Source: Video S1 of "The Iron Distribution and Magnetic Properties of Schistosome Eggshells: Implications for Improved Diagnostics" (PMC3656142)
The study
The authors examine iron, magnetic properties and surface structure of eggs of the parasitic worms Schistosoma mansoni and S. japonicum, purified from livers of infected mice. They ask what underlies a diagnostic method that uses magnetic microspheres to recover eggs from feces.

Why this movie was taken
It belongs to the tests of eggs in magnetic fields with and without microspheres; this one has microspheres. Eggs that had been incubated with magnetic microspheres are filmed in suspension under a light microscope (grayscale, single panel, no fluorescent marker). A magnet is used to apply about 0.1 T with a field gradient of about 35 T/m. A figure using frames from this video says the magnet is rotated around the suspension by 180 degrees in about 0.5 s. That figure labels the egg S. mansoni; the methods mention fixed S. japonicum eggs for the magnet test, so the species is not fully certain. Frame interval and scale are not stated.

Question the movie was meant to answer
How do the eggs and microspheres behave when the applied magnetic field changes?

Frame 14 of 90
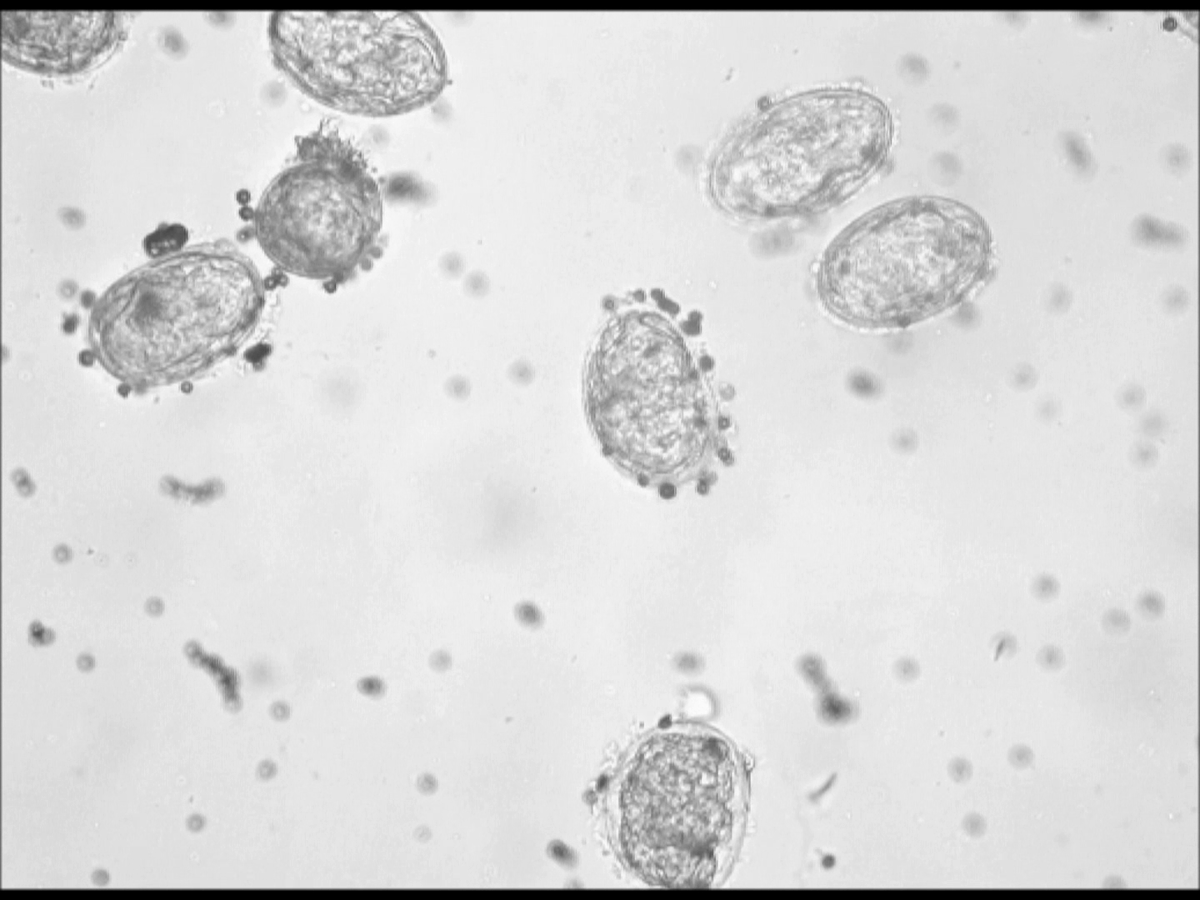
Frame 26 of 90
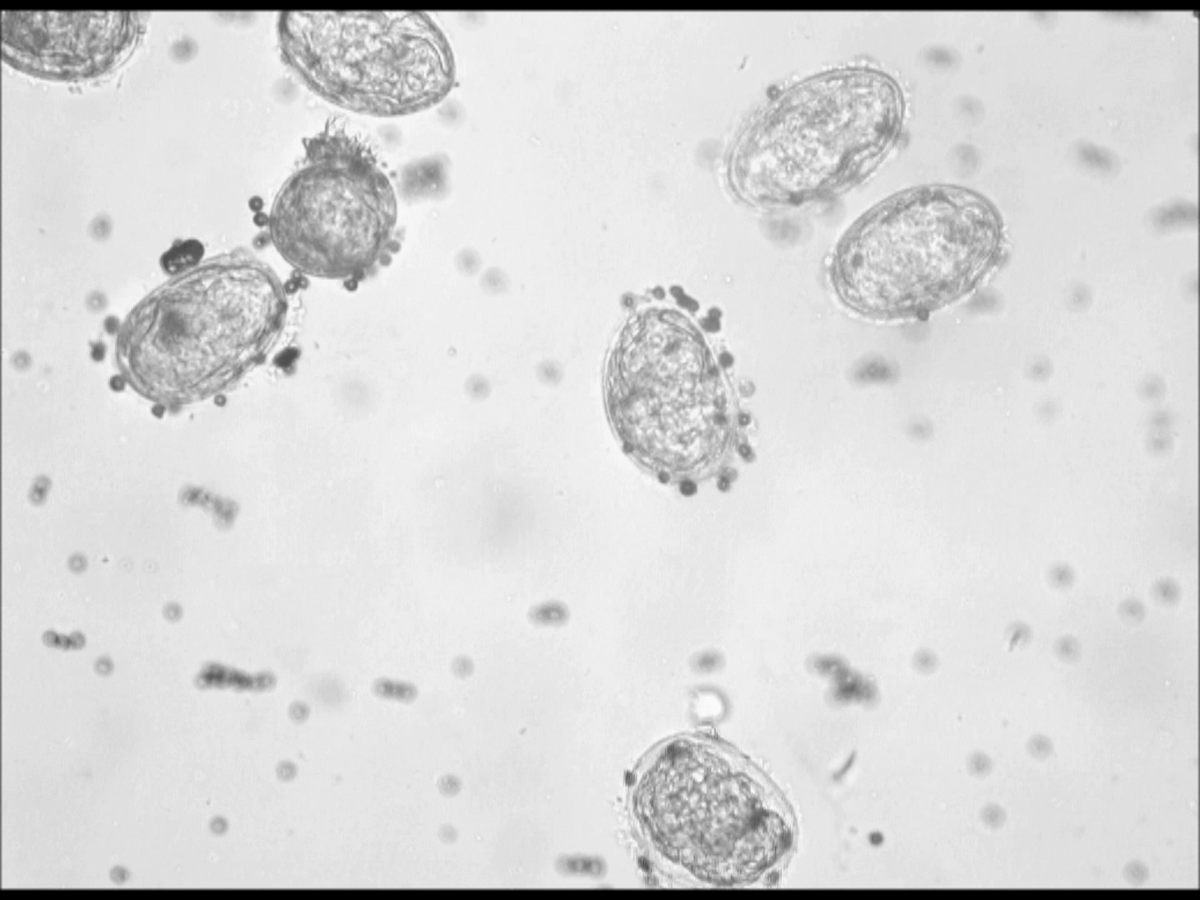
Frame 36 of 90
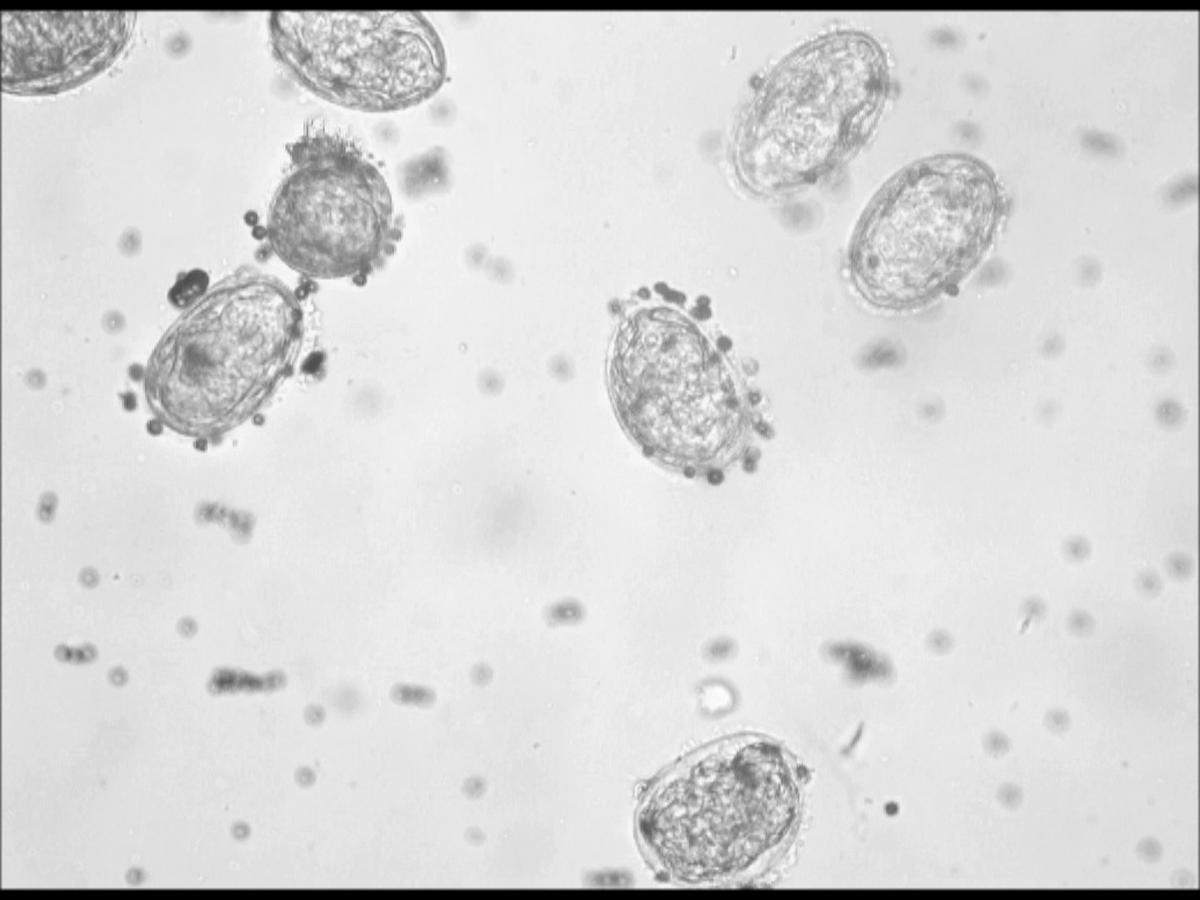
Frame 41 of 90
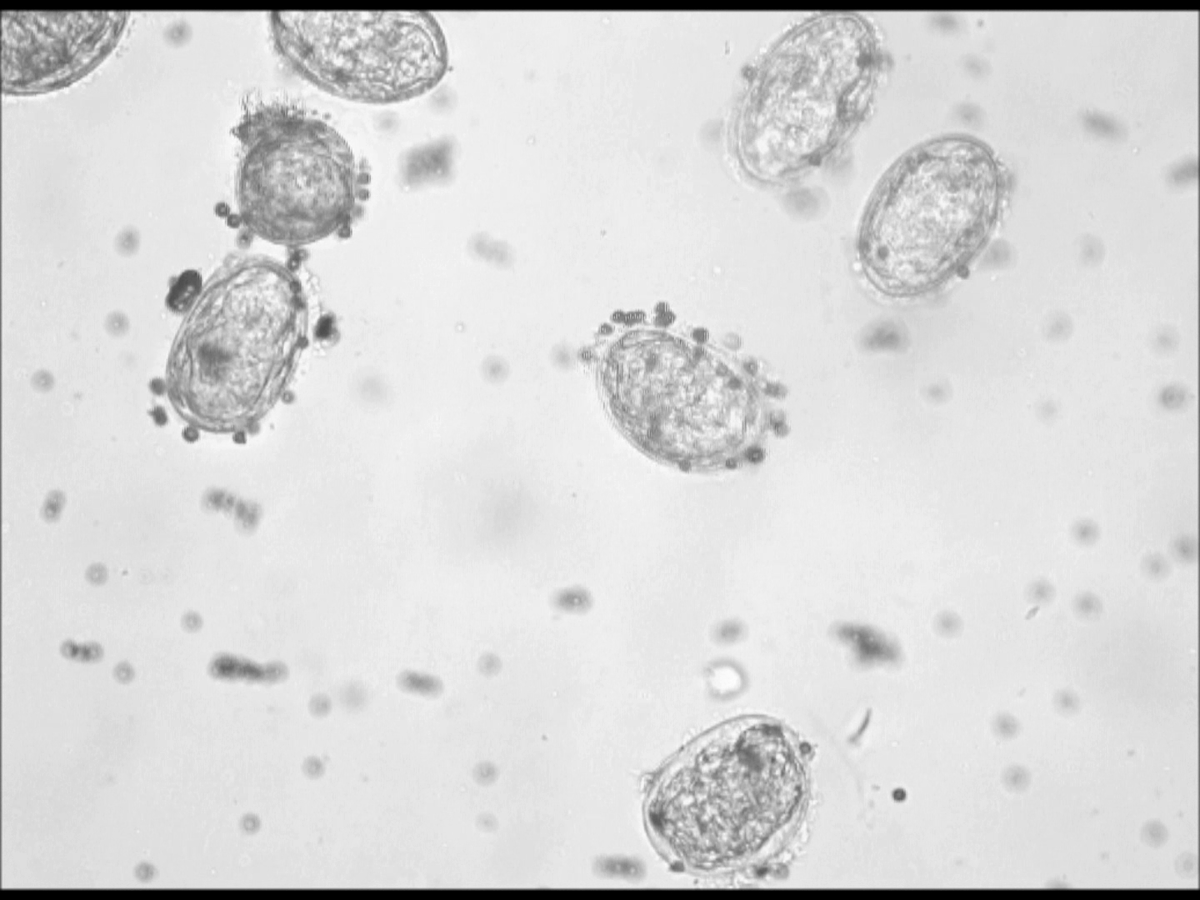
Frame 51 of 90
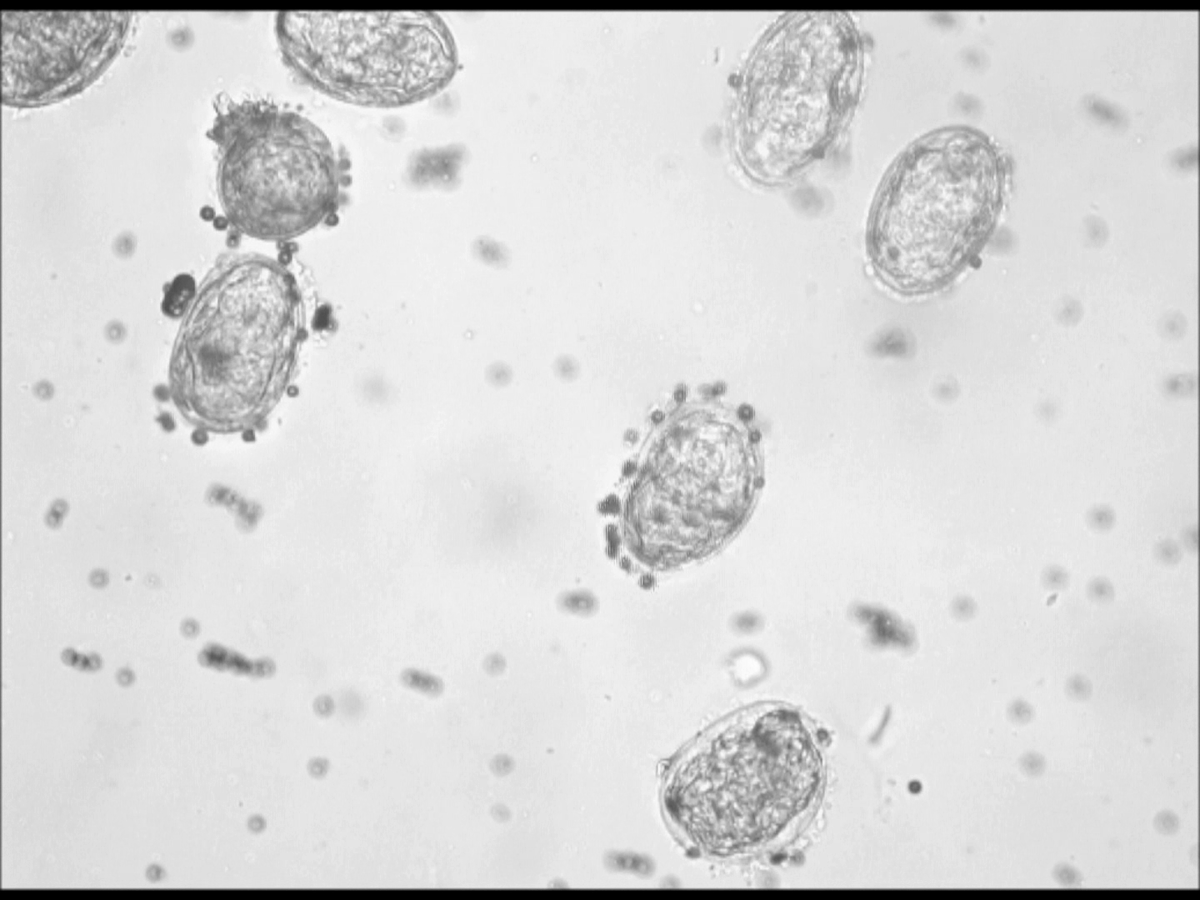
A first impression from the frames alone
Chain folding and egg turns of well over 90 degrees suggest that the beads respond to field polarity, not just its axis. Seen: at frame 16 the chain below the left-hand egg bends into a V and the darkest chain crumples, then both reopen by frame 21. The lowest egg turns almost 130 degrees by frame 36. The central egg's heavy bead flank ends up on roughly the opposite side by frame 56-61. Known: a body with purely induced, axial magnetisation needs to turn no more than 90 degrees to realign, whereas flexible chains of fixed dipoles can buckle when the field reverses. Inference: the beads or clumps keep some remanent moment, which matters because remanence would make eggs tumble at each field reversal during recovery.

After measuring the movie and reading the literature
Two beaded eggs turned like small permanent magnets
After a quick change of magnetic field, two of the four tracked worm eggs carrying many or several magnetic beads turned about 130 and 155 degrees while free bead chains showed the field axis nearly still, which suggests, but does not prove, that some beads keep a small permanent magnetisation.

Magnetic beads used to pull schistosome eggs out of faeces are usually treated as purely induced magnets, which follow the line of a field but not which way along it the field points. The first reader suspected otherwise. The decisive tests, reversing a uniform field along a fixed line and measuring the beads' hysteresis, were not done and cannot be done from this movie, so the cause stays inferred.

The movements are real. The file holds about 36 distinct images. Between frames 14 and 19 free chains crumple and take a new direction, and eggs, still until then, begin to turn. The lowest egg, with about four visible beads, turns 130 degrees by frame 39; the heavily beaded central egg turns about 155 degrees by frame 56-61. These are 2 of 5 tracked eggs and 2 of 4 beaded ones. The other two beaded eggs, joined together, turn only about 40 degrees and say nothing about polarity.

Free bead triplets mark the field's line. They stay within 10 degrees in frames 19-44, then drift opposite to the eggs. Eleven of 12 free clumps agree on that line within about 23 degrees. They are not stuck: from frame 61 to 84 the triplets turn 55 degrees and 4 of 4 beaded eggs follow by 52-57, while a nearly bare egg does not. A direction-sensitive torque reproduces the two large turns within about 4 degrees rms; a line-only torque misses by 38-59. One of 12 free clumps, a doublet, lies almost across the field, which is odd for two induced spheres but is a single case.

Against this reading, a field tilted out of the plane could also drive turns above 90 degrees; triplet length argues against it but does not exclude it. Torque was probably not constant, because three eggs speed up together at frames 36-41. The central egg swings round its beaded side and may have been stuck. Gradient pull is too weak by an estimated threefold for that egg and over tenfold for the lowest. Flow adds a slow turn.

Fig. 5 shows the central egg's turn with arrows for a magnet rotating alongside. The chains suggest that the field's line had already swung. Figs 4, 6 and S1 concern eggs alone and bead counts, and the passages I retrieved do not discuss bead remanence.

The physics is known: bonded superparamagnetic dimers carry fixed moments and turn about 180 degrees on field flips (PMC13626079). What remains is a likely new case in parasite egg conjugates, from two eggs in one event.

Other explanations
R1. The magnet rotated continuously with the eggs and dragged them axially (caption of Fig. 5). For: caption and arrows. Against: triplets stay within 10 deg in frames 19-44, then turn the opposite way, although they respond within 1-2 steps in 14-19 and turn in 61-84; 11 of 12 clumps agree on the axis within about 23 deg. Aliasing would need exactly 180 deg per step. About 0.03.

R2. Linear induced torque in an oblique field: a vertical component gives a 360-deg-periodic torque on a body with a tilted easy axis, so turns above 90 deg need no remanence. For: foreshortened clumps before frame 16; the left triplet shortens later (38.5 -> 34 px, frames 21 -> 81). Against: triplets keep near full length in frames 21-51 (37-39 px; doublet 27.5); it does not explain the doublet. Not excluded. About 0.2.

R3. Gradient pull on a bead-heavy flank. Against: Stokes estimate omega ~ 0.75 N a v/R^2, using the whole single-bead drift in frames 21-56 (up to about 7-8 px/step, mostly shared flow) as slip, gives about 8 deg/step for the central egg (N about 20) and 1.6 for the lowest (N about 4); observed maxima 25 and 22. The margin for the central egg is only about threefold and N is a rough count. About 0.05.

R4. Flow. For: the nearly bare egg turns +40 deg in the same sense (by frame 56, rising to +66) and non-magnetic debris about 15 deg. Against: the two eggs turn 3-4 times further by frame 56, stop, and reverse with the field. A contributor; about 0.04 as main cause.

R5. A doublet with an easy axis fixed in a bead, or a hidden third bead, could explain the single off-axis clump without remanence; not tested. It would not explain the egg turns.

R6. Duplicate frames or tracking error: excluded by eye and NCC.

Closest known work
Nearest: PMC13626079 (opened; Tett et al., Soft Matter 2026). Bonded 3 um 'superparamagnetic' dimers carry a weak body-fixed moment, sit at an angle to the field, and above a threshold turn by about 180 deg at each field flip. Same: fixed moment inferred from off-axis dimers and large turns. Differs: clean dimers in controlled uniform mT fields; no eggs. It cites earlier reports of permanent moments in commercial beads. What is left as new is only the application to parasite egg-bead conjugates and the re-reading of Fig. 5.

PMC8642389 (opened): ferromagnetic filaments buckle into U or S shapes on field inversion. Differs: DNA-linked chains, controlled field.

PMC2100366 (opened): original bead recovery of S. mansoni eggs with Bangs, Dynal and BioMag beads; retrieved passages contain nothing on rotation or remanence.

PMC12895231 (not opened; abstract in search): magnetisation anisotropy lets fields rotate superparamagnetic beads.

PMC3656142: the source.

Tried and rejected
Chain folding as proof of remanence: rejected; clumps also change projected length and fast axis rotation can fold chains. First egg tracking used windows about 80 px too low for four eggs and suggested a false sideways jump; redone, angles agreeing within about 5 deg for the beaded eggs and 10 deg for the nearly bare one. Axial fits for the two key eggs failed. Polar fits for the left and round eggs were no better than axial ones. Mixed fits (rms 1.5-2.3 deg) have too many parameters to interpret. Search for more off-axis clumps: only 1 of 12 found, so the doublet is weak support; tracks on egg-attached clumps, eggs, debris or frame edges in that output were set aside. Literature searches for bead-laden cells or eggs turning through remanence found nothing closer. No frame rate or scale is given, so no moment in physical units is claimed.

